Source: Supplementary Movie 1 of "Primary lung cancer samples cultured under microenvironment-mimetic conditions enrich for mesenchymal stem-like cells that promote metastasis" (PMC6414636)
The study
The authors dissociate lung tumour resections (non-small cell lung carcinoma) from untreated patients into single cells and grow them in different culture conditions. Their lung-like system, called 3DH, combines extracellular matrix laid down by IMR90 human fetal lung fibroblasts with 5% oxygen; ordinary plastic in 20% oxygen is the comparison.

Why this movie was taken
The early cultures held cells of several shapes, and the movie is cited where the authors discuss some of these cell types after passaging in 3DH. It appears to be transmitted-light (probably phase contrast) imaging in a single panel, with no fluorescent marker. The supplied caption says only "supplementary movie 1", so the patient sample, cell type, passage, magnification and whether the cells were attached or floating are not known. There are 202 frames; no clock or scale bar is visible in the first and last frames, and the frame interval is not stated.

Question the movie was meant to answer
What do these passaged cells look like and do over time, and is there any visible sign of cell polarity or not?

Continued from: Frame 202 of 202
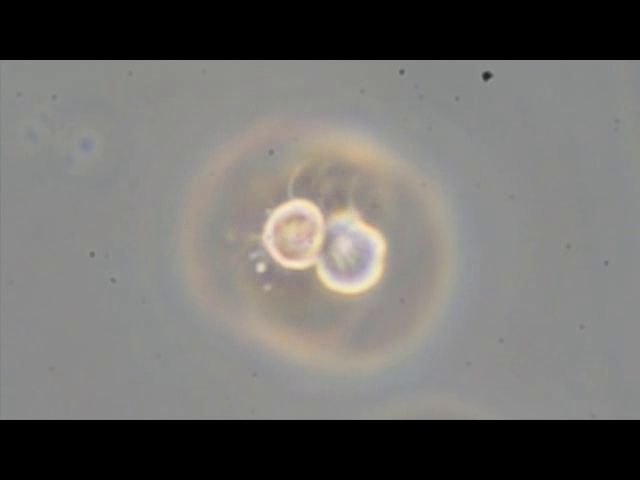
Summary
Two joined, rounded cells, probably multiciliated airway epithelium, behave as one loosely attached or floating body. In such cells, dynein-driven cilia normally move mucus across an anchored sheet; detached, the same force can turn and propel the cells, as in ciliated airway spheroids that spin around their own axis (PMC5364668). That is probably what happens here. The left cell carries a broad fringe over its outer and upper surfaces. Its tufts bunch, swing outward and bunch again about every six frames (for example 8, 14, 20, 26; 71, 77; 162, 168, 175), as beating cilia would, although single strokes are not resolved. The right cell shows fewer strands, mainly on a lobed side, and its outer end stays bare. The lobe appears below near frames 27, 89 and 151 and above near 62, 120 and 189, and the whole pair repeats its views every 63 to 64 frames. The left cell's views recur in the same order without reversing, so the pair probably turns steadily in one sense, about ten fringe cycles per turn. Lobe and strands repeatedly share a side, which favours a fixed pole over repeated blebbing. The pair drifts unevenly about 1.7 cell diameters toward its bare end by frame 160, then mainly downward by about 0.7 diameter by frame 202, past stationary specks. Contact persists throughout, with no division, spreading or separation visible.

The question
The movie answers this partly. It shows what these two cells look like and do: they are rounded, joined, fringed, turning and moving. It also shows structural polarity, since projections stay on one broad side while the right cell's outer end remains bare (frames 1, 62, 160, 202). Frames 121 to 125 and 189 best show strands on the same side of both cells, suggesting aligned poles. The fringe's rhythm makes motile cilia much more likely than filopodia, but the movie does not establish ciliary identity or molecular apical-basal polarity. The beat frequency cannot be given because the frame interval is unknown, and a faster beat could be undersampled. It also cannot show that 3DH caused or preserved the asymmetry, because there is no comparison culture, or whether the cells are malignant. One pair cannot represent the passaged population.

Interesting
First, the two cells keep their fringed sides aligned while turning. They may have retained a junction and shared apical orientation from the tissue, or re-established it in culture. I am moderately sure of the alignment, not its origin. Staining for acetylated tubulin, ZO-1 and E-cadherin, with tracking from dissociation, would test this.

Second, the 63- to 64-frame cycle suggests regular rotation driven by unequal ciliary force. I am sure of the recurrence, fairly sure that it is turning and not rocking, and less sure of the cause, since no link between tuft movement and each push could be shown. High-speed or three-dimensional imaging with tracer beads, with and without the dynein inhibitor ciliobrevin D, would separate ciliary thrust from currents; blebbistatin would test blebbing.

Third, bright tips and dots recur in the fringe at about the same six-frame spacing, including the dot that leaves the left cell at frames 151 to 153. They are probably bunched or bent cilia tips seen once per beat, more than mucus or debris, which should not keep time; my confidence is moderate. Imaging at over 100 frames per second, with MUC5AC/MUC5B labelling, would decide.

